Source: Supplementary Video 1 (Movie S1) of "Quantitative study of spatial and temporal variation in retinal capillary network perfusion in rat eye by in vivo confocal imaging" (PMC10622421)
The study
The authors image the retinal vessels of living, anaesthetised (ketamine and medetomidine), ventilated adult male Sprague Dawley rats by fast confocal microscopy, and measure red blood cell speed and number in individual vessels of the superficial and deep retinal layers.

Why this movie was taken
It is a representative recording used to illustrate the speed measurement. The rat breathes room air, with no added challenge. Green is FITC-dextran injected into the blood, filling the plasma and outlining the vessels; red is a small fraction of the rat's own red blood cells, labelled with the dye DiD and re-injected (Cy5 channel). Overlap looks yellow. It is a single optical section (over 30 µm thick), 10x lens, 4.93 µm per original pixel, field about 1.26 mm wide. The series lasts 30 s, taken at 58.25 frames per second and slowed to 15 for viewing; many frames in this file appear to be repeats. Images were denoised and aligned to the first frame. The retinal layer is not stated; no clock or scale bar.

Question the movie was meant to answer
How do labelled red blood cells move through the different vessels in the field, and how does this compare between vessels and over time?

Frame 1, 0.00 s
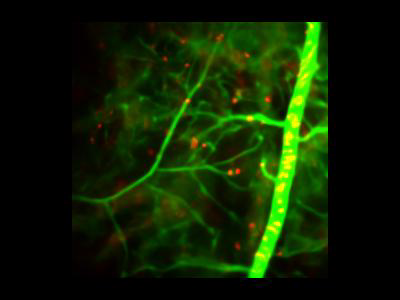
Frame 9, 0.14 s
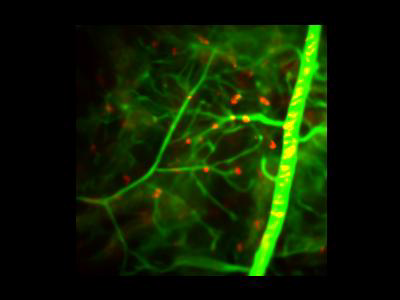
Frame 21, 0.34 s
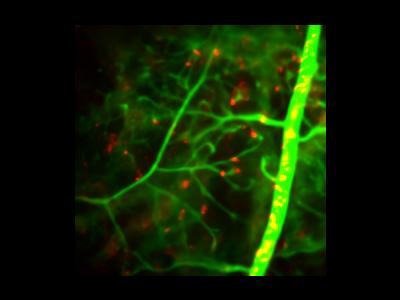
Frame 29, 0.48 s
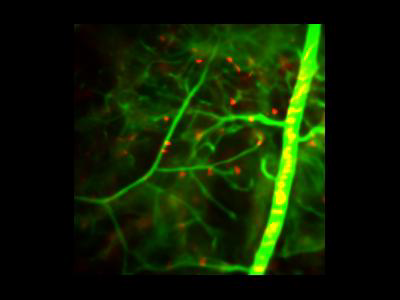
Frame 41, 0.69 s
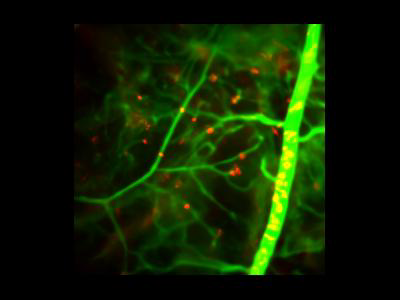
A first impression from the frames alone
One labelled cell stalls in a capillary for at least 20.5 s under room air, then leaves by slow creep followed by fast transit. The kymograph shows one unbroken, nearly flat DiD band at the lower prong tip from the first frame to about 20.5 s, ending abruptly. The notes follow the cell outward by about 15-20 µm at 20.78 s and into the hooked tributary by about 21.3 s. The upper prong and sister branch on the same line pass cells throughout, so this is a local stall and not a fall in supply. Cells lodging in and leaving capillaries is established from other work (notes cite PMC8842443). That creep before escape means squeezing past a narrowing or release of something ahead is inference. Onset was not recorded, so 20.5 s is a minimum.

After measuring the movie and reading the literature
Red blood cell stalls 20 seconds, then leaves
In one rat retina, one labelled red blood cell stayed almost still in a tiny vessel for at least 20.4 seconds while neighbouring vessels kept flowing, and a second, fainter object about 110 micrometres along the same path was also held and left within about 0.2 seconds of it.

What blocked the vessel, and whether the two held objects share it, could not be tested: there is no leukocyte or pericyte label, no resolved wall, and no second movie. Everything below is one capillary in one rat.

One labelled red cell (1 of 1 followed) is held just past the tip of the lower arteriolar prong from the first frame until about 20.4 s, so the stall lasted at least 20.4 s. The vessel image is stable to 0.1 pixel, and the spot leaves by moving through successive frames, so this is not drift, focus loss or a fixed object. It crept about 7 µm downstream while held, then moved at roughly 50 µm/s for 0.6 s and roughly 370 µm/s afterwards, passing close to the foot of the hooked tributary. Entry into the hook is not shown.

The stall was local. The sister branch carried about one labelled cell per second before and after, and cells kept reaching the prong tip. At a strict threshold no cell crossed beyond the stalled one, and three of about eleven later arrivals did; at a looser threshold the difference vanishes (7 hits before).

The first reader missed a second, dimmer object on the same path. It too was held, drifted about 15 µm upstream, and left within about 0.2 s of the first; the gap shrank from about 122 to 104 µm. Control spots drifted only 0.4-0.5 pixel against 3 pixels, although not by zero. Against a shared stagnant column: the objects' jitter is uncorrelated, the upstream cell moved first or together, and the second object is faint and broad beside bright vessels. I therefore give a shared segment even odds, and real convergence one in four. The first reader's squeezing past a narrowing stays possible.

At least one other spot stays held for nearly the whole recording, and two more probably do. Anaesthetic, high glucose and light exposure, acknowledged by the authors, could contribute.

The paper does not report stalls in the text I read. Fig. 2 shows this field, but the traced segments leave this branch out, and the software picks moving streaks. Retinal capillary stalls of seconds to minutes are published for mice, 9 in 589 segments (PMC8842443). This is a new case of a known kind. The opposite creep and joint release were not found in print, but rest on one event.

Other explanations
1. The bright cell is itself the plug, squeezing past a narrowing (about 0.3), the first reader's view. For: downstream creep, then acceleration; it moves first or together with the other. Against: it does not explain the second object's upstream drift, if they share a vessel. No narrowing was seen.
2. The second object is in a different, overlapping vessel, and the joint departure is chance (about 0.25). For: dim, broad, uncorrelated jitter. Against: it lies on the path later cells take and leaves the same way within 0.2 s.
3. The bright object is a DiD-positive leukocyte, not a red cell (about 0.1). Untested; it looks like neighbouring labelled cells.
4. Fixed object lost by focus shift or drift (<0.01). Against: it walks off through successive frames while the vessels stay still.
5. A series of different cells (<0.03). Against: one continuous track in all kept frames; only every third frame was decoded.
6. Light exposure, medetomidine or high glucose as the trigger: cannot tell. The authors list all three as limitations.

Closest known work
NEAREST: PMC8842443 (passages opened), mouse retina, adaptive optics: 9 stalls in 589 segments of euglycaemic mice, 7 in 440 of hyperglycaemic mice, seconds to minutes, always reperfused, 'a single stuck cell halts flow in an entire branch'. Same: a reversible retinal capillary stall of this length. Left as new: rat, labelled cell tracked through the release, and (n=1) a second held object drifting the other way and leaving within about 0.2 s, which the passages I read do not describe.
PMC10495839 (passages opened): mouse cortex, most stalls under 8 s.
PMC12340613 (passages opened): brief cortical stalls and hypoxia.
PMC6516827 (passages opened): single-cell flow in mouse retina; no stall dynamics in the passages found.
PMC4465795 (word search): same labelling in rat retina; no match for stall, stop, reverse or stationary.
PMC13334891, PMC8962364: abstracts' openings only.

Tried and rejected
Drift, focus loss and repeated frames as causes of the departure: rejected.
Measurements against or not supporting the segment-stall reading: jitter of the two objects uncorrelated, r=-0.03; the upstream cell starts first by 0-0.2 s; 7 pre-release hits beyond the cell at threshold 60, none at 80, so the Fisher test depends on a threshold chosen after looking; drift of the second object p=0.09 in the first 10 s alone; control spots drift by 0.4-0.5 px; tip arrivals did not rise after release, 1.6/s before and 1.2/s after.
Dropped as tests: a crossing count with a fixed threshold, which saw none even after release, and one at arc 48-55 px, swamped by the stalled cell's halo. The brighter green at the tip before release overlaps colour-compression artefact and was not interpreted.

